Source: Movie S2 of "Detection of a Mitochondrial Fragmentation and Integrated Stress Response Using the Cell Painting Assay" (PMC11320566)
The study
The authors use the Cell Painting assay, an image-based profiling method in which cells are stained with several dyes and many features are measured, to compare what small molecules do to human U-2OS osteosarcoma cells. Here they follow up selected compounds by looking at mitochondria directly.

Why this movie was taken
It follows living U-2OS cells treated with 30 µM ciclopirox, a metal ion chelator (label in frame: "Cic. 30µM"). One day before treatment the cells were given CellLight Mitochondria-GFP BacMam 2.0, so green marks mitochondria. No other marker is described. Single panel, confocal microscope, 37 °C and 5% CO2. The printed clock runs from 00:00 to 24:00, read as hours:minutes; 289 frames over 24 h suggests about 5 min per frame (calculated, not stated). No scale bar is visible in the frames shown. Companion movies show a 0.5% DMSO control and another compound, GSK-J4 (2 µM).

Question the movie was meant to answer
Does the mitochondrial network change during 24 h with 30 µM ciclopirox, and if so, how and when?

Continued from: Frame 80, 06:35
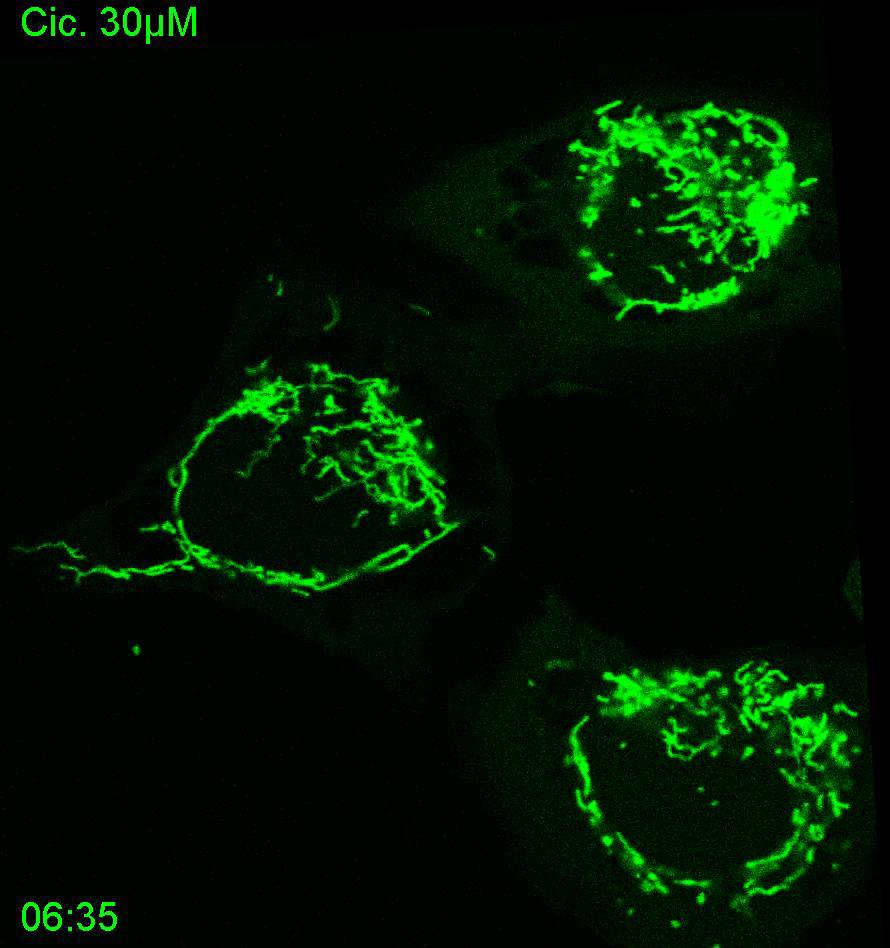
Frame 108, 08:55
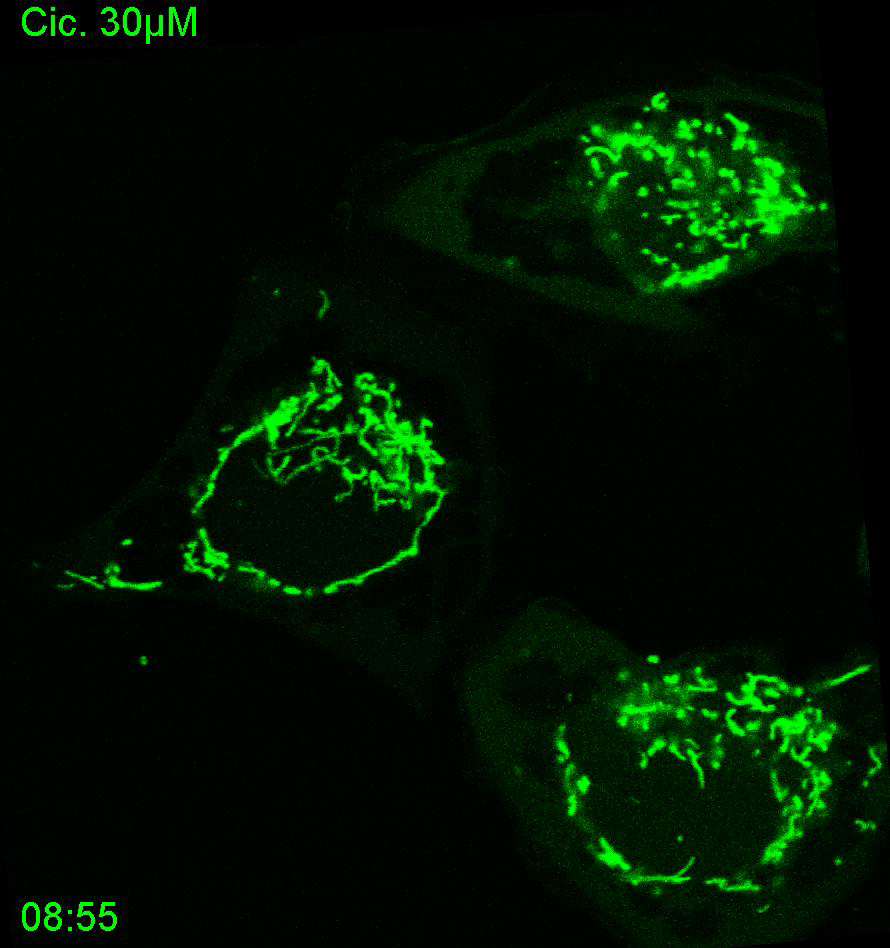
All three cells are becoming heavily vacuolated. In the upper cell, the voids facing the left cell enlarge from about 06:50, a crescent-shaped one opens under the nucleus by 07:20, and by 08:10 large compartments separated by thin strands of cytoplasm fill much of the space between nucleus and tip. In the left cell they spread round the nucleus and into the base of the tapering process. The lower cell's corner void is large and lobed by 08:10, with others near its far-side margin. Coalescence of smaller compartments is likely; lipid droplets now fit less well with this size and irregular shape.

The upper cell's mitochondria next to the vacuoles dwindle to a few by 07:45, perhaps displaced. The rest end as mostly short rods and dots, but curved rods at 08:10 mean focus may exaggerate fragmentation. The lower cell's ring is smooth and tubular at 08:10, so the segmentation at 06:35 was not lasting, although it returns by 08:55.

The left cell withdraws tubules from its pointed tip, and by 08:55 a gap separates the process strands from its perinuclear network. A vacuole occupies part of that gap, so displacement is as plausible as fission. Long tubules persist around the nucleus.

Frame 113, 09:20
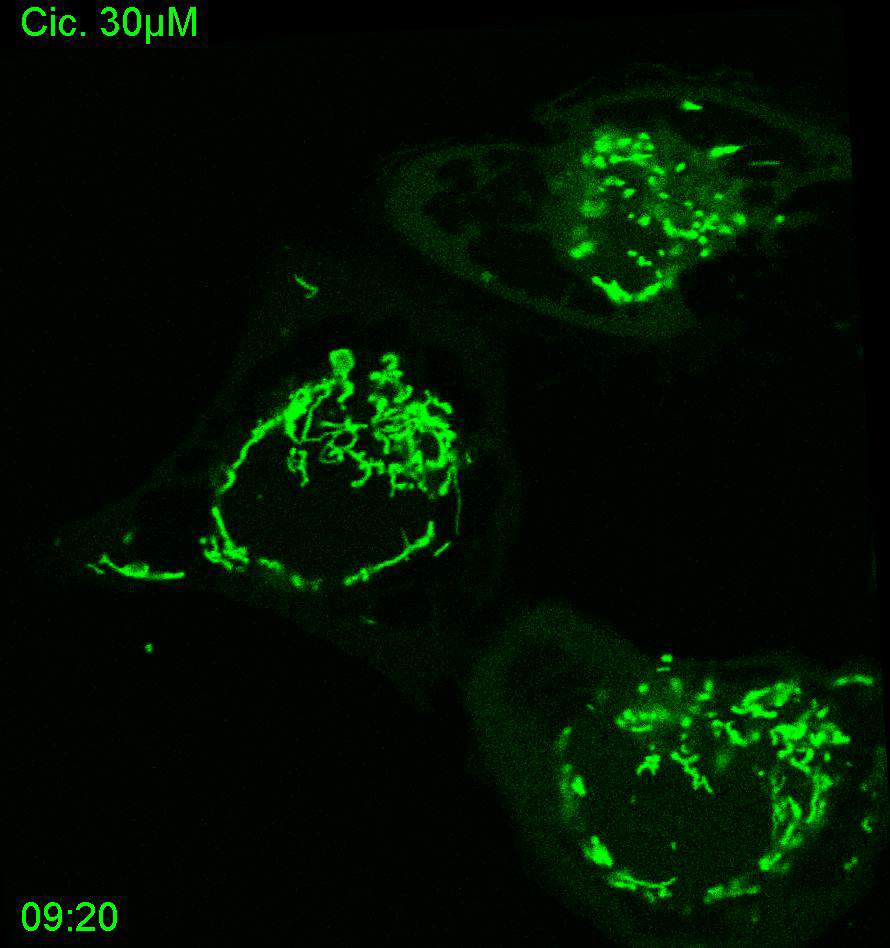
The upper cell withdraws its far end while vacuoles fill what remains. From about 08:55 the flank away from the left cell pulls in, leaving a concave edge and scattered residues on the substrate, and a large reporter-free space opens along the opposite flank behind a thin rim. The compartments facing the left cell remain, divided by thin cytoplasmic strands. Nucleus and mitochondria are left in a compact central mass, and the dense cluster at the far end thins into scattered dots and short rods by 09:20. Margin retraction and displacement by vacuoles are probable, and fission may add to them. Several mitochondria are blurred, so some of the apparent loss could be organelles leaving focus.

The left cell is also strongly vacuolated, with compartments around its nucleus and in the base of its process, yet it keeps long, branched tubules over the nucleus. Vacuoles and tubular mitochondria can therefore coexist. One tubule at its upper edge forms a compact, bulb-like loop by 09:05. A gap opens in its lower ring by 09:20; fission or movement out of the section could explain it.

The lower cell's ring stays segmented and partly blurred, and its corner void doesn't clearly enlarge.

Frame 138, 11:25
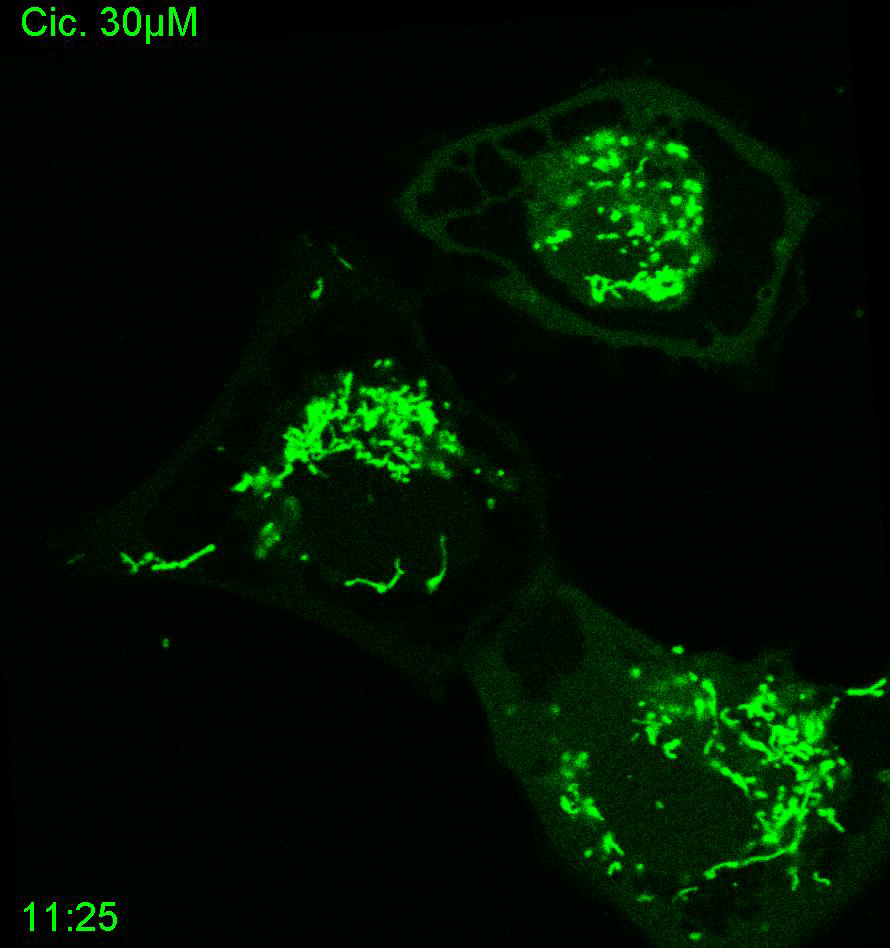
The left cell is now gathering its mitochondria into a compact cluster at the nuclear end facing the upper cell. A tubule spans the side gap of 09:20 by 09:25–09:35, although the bottom of the ring stays faint and broken. From 10:45 the remaining lower arc shortens, and by 11:10–11:25 it is two isolated strands. The clustered tubules look shorter and more crowded. Dynein-driven clustering with some fission would fit, and focus may exaggerate the loss; strands persist in the tapering process. Large vacuoles now occupy most of the cytoplasm between nucleus and margin.

The upper cell detaches its far tail by about 09:40, leaving a fragment behind, and re-spreads sideways. Its margin draws into ragged strands around 10:45, then smooths by 11:25, so it still remodels its edge. Its vacuoles enlarge until a nearly continuous clear space separates nucleus and mitochondria from a thin rim. The confined mitochondria are mostly dots and short rods, with one branched cluster; shortening is clearest in this cell so far.

The lower cell's corner vacuole rounds up, and others lie along its far margin. Its lower ring thins into separate pieces, yet long tubules remain on the far side.

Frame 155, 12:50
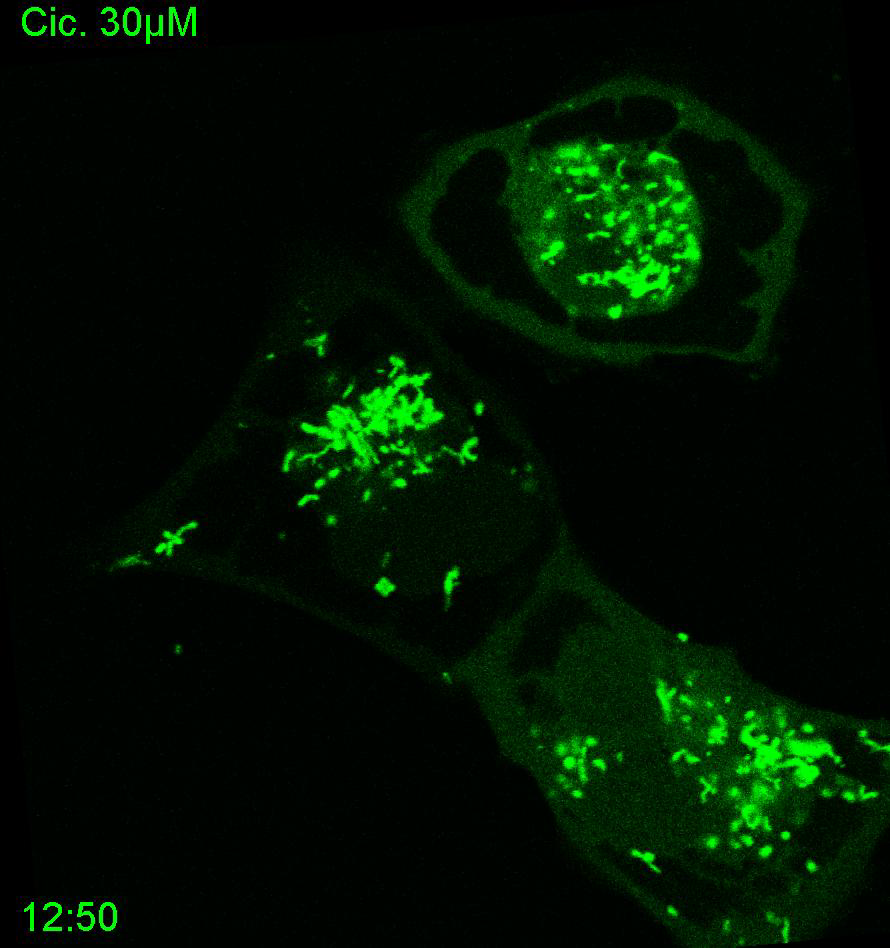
The balance in the lower and left cells now seems to be shifting toward shorter, separate mitochondria. The lower cell still has long far-side tubules at 11:40, but they shorten by 12:00–12:10. Mostly short rods, dots and clumps remain at 12:50, when many are sharp, so the blur around 12:10 doesn't explain everything. More fission or less fusion is plausible. Its corner vacuole becomes larger and irregular, with a smaller one beside it, and more compartments line its far side.

The left cell's cluster loosens into thicker-looking, shorter rods. The strands below its nucleus line up as one branched tubule at 11:35–11:55, so end-to-end fusion is still possible, then shrink to compact pieces by 12:50. A long tubule beside the nucleus at 12:20–12:35 likewise shows that elongation continues, although only short, branched pieces remain there by 12:50.

In the upper cell, the partitions between vacuoles facing the left cell disappear, leaving one large compartment in this section, which is compatible with vacuole fusion. Its edge withdraws from about 11:50, leaving thin retraction fibres, then spreads again by 12:35. One branched mitochondrial cluster barely changes throughout, suggesting that confinement restricts movement.

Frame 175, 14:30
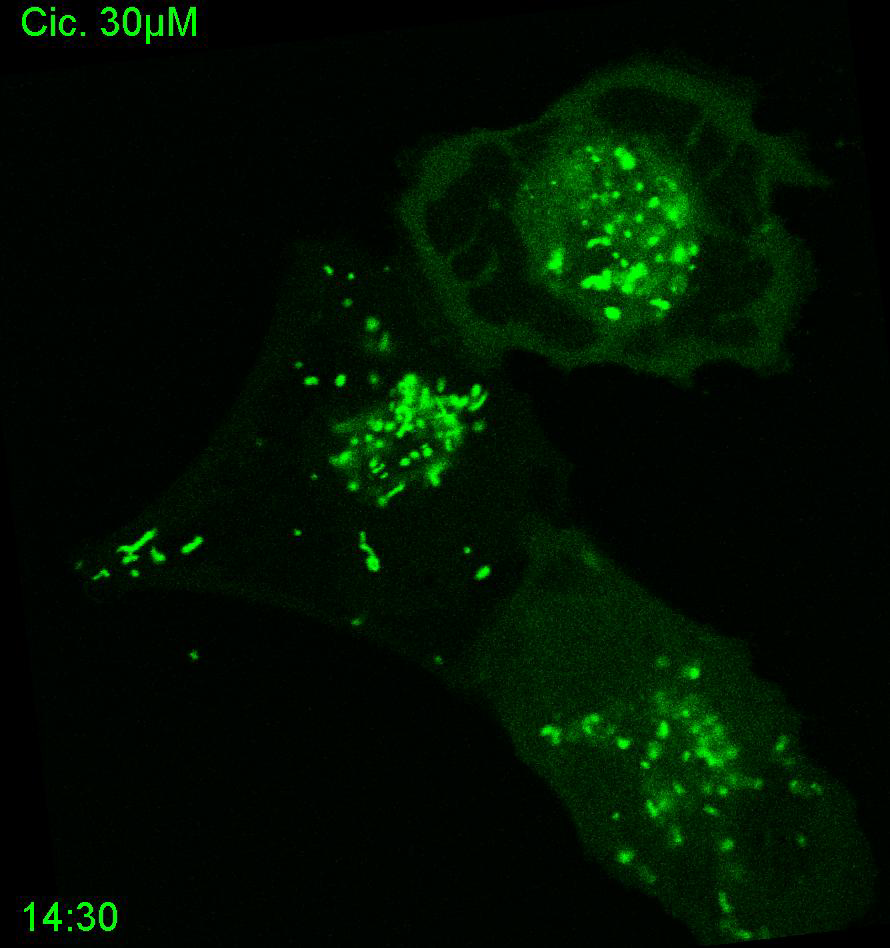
All three cells now hold mostly short, separate mitochondria, so the shift toward fission, or away from fusion, suspected at 12:50 has held through this interval. The left cell, once the most tubular, breaks its cluster into short rods and dots, although its organelles stay in focus. It has one thin tubule below the cluster at 13:40, but this is a short, bulb-ended piece by 14:30. Rods shift and spread within the tapering process, so some transport continues. The lower cell never regains long tubules, even when its mitochondria are sharp at 13:55 and 14:15, so the blur at 14:30 only exaggerates their dot-like form. This cell also draws in its broad flank from about 13:00 and narrows toward a spindle.

The upper cell's vacuoles show partitions again, on the far side from 13:00 and facing the left cell by 13:50, so the single compartment at 12:50 need not mean that the vacuoles had fused there; the section may have missed the partitions. Its margin spreads into ruffled lobes. The lower cell's corner vacuole fades, is clear at 13:55 and fades again, suggesting focus rather than repeated emptying.

Prolonged iron loss could drive this fragmentation. DMSO-treated cells imaged for as long keep long tubules, which argues against imaging stress as the whole cause.

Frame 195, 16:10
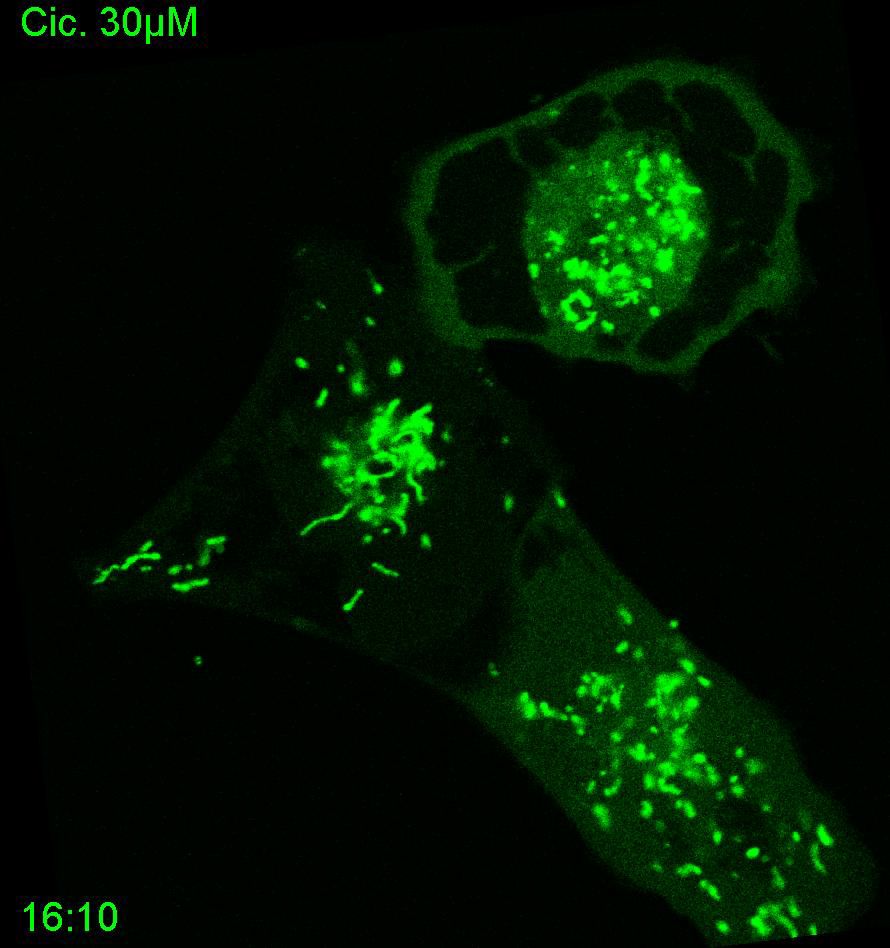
The left cell is rebuilding tubules, so its fragmentation is at least partly reversible. Its short rods and dots become longer and more interlinked by 15:20. A long tubule reaches out from the cluster toward the tapering process by 15:30 and is still there, somewhat shorter, at 16:10, when curved tubules and loops fill the cluster. Renewed fusion with outward transport is probable, though focus may add to the apparent linking. The cluster stays compact, so positioning and the fusion–fission balance seem separable.

The lower cell's mitochondria remain mostly short rods even when sharp at 16:10, so fragmentation persists there. Its corner vacuole is a narrow slit at 14:55 and is no longer evident at 15:50–16:10, when the mitochondria are sharp; the compartment has probably shrunk or been recycled.

The upper cell's ruffled margin smooths into a rounded rim around large vacuoles, some with incomplete partitions. Its mitochondria stay confined centrally, where an open ring persists from 15:15. That could be a curled or stress-induced ring-shaped mitochondrion, or several organelles around a vesicle.

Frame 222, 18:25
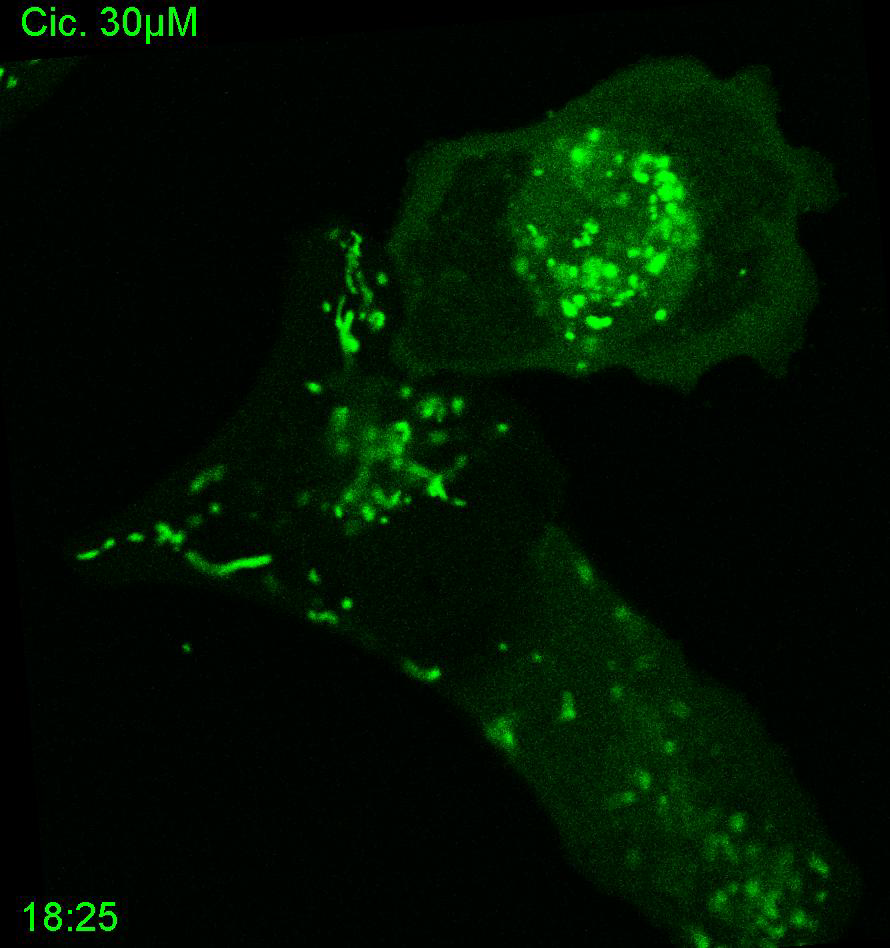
The left cell is redeploying mitochondria from its perinuclear cluster into its arms, so microtubule transport still works after 18 hours. In the arm beside the upper cell, scattered dots give way to a short tubule by 16:20–16:30 and several long strands by 18:00, and a long strand also forms in the tapering process. Fusion probably contributes. The cluster itself, branched at 17:40, looks sparser and more dot-like by 18:25, partly through blur. Its own vacuoles shrink and fade over these hours, leaving mainly narrow crescents beside the nucleus, so vacuolation can subside while the cell lives.

The upper cell keeps its large vacuoles: they are clear at 17:45, when its mitochondria are sharp, and hazy at 18:05–18:25, when these blur, so the haze is mainly a focus shift and not vacuole loss. Its margin spreads into lobes. Its mitochondria stay central and mostly dot-like, consistent with confinement by the vacuoles.

The lower cell concentrates short mitochondria at its far end from 16:55, thinning its middle. A thick tubular strand in its near corner at 17:40 doesn't last; fragmentation otherwise persists, exaggerated by blur at 18:25.

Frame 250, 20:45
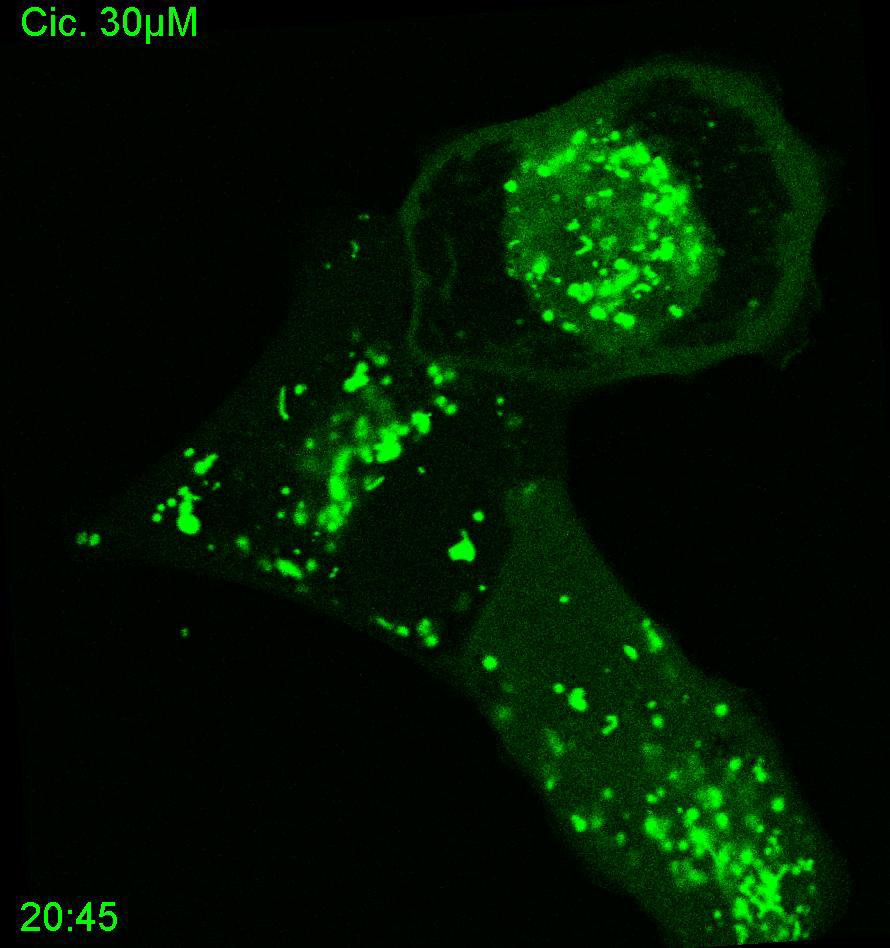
The left cell is losing the tubules it had sent into its arms, so the renewed elongation after 15:20 gives way again to compact mitochondria. In the arm beside the upper cell, strands break into short pieces by 18:50–19:10 and are nearly gone by 19:35; fission followed by retrograde transport is plausible. The long strand in the tapering process is replaced by a thick, compact body by 18:50, and a bulb-ended tubule beside the perinuclear cluster apparently shortens into a similar body by 19:10, which persists to 20:45. Swelling or coiling could produce this; GFP can't identify autophagic engulfment.

The lower cell still makes curved tubules at 19:10 and a branched one at 20:00, but at 20:45, in sharp focus, most of its mitochondria are dots or short rods.

In the upper cell, large vacuoles are clear when mitochondria are sharp (18:50, 19:10, 20:45) and hazy when they blur, so they persist throughout. The left and lower cells no longer show comparable compartments even in the sharp frames. The upper cell's mitochondria remain fragmented and central.

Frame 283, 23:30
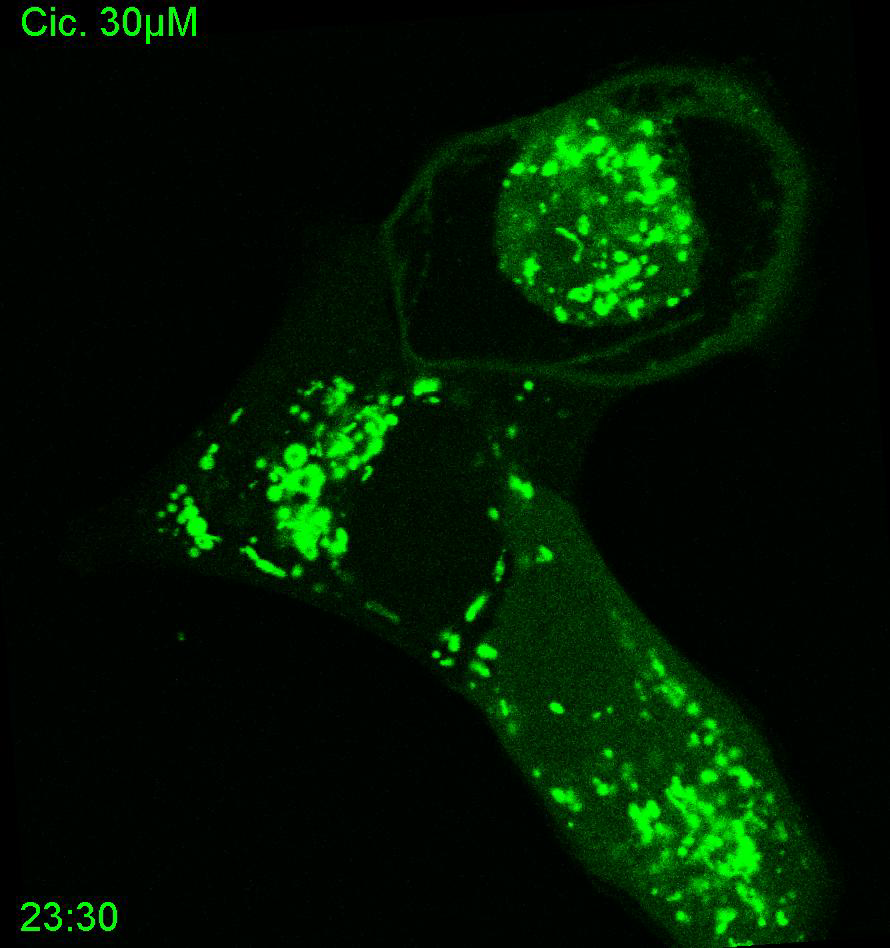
The left cell is packing its mitochondria into a dense perinuclear cluster of thick rods and rings, while the outer part of its tapering process loses its last small mitochondria. Much of the apparent filling between 21:40 and 22:10 is blur giving way to sharper focus, but the clustering persists. By 23:30 several mitochondria have hollow centres, like the doughnut forms described in other stressed cells; vesicles ringed by organelles remain possible.

The compact body on the other side of this cell's nucleus lengthens from 21:40, widens again by 22:10 and is a slender rod from 23:00. Reversible coiling or swelling therefore fits better than the autophagic engulfment I raised at 20:45.

The lower cell stays mostly fragmented, though a few mitochondria reach its near corner by 23:00, probably by transport. In the upper cell, vacuoles still surround the central mass, where one short branched tubule persists. Near 24 hours, the networks are fragmented but still remodelling, and no cell has visibly died.

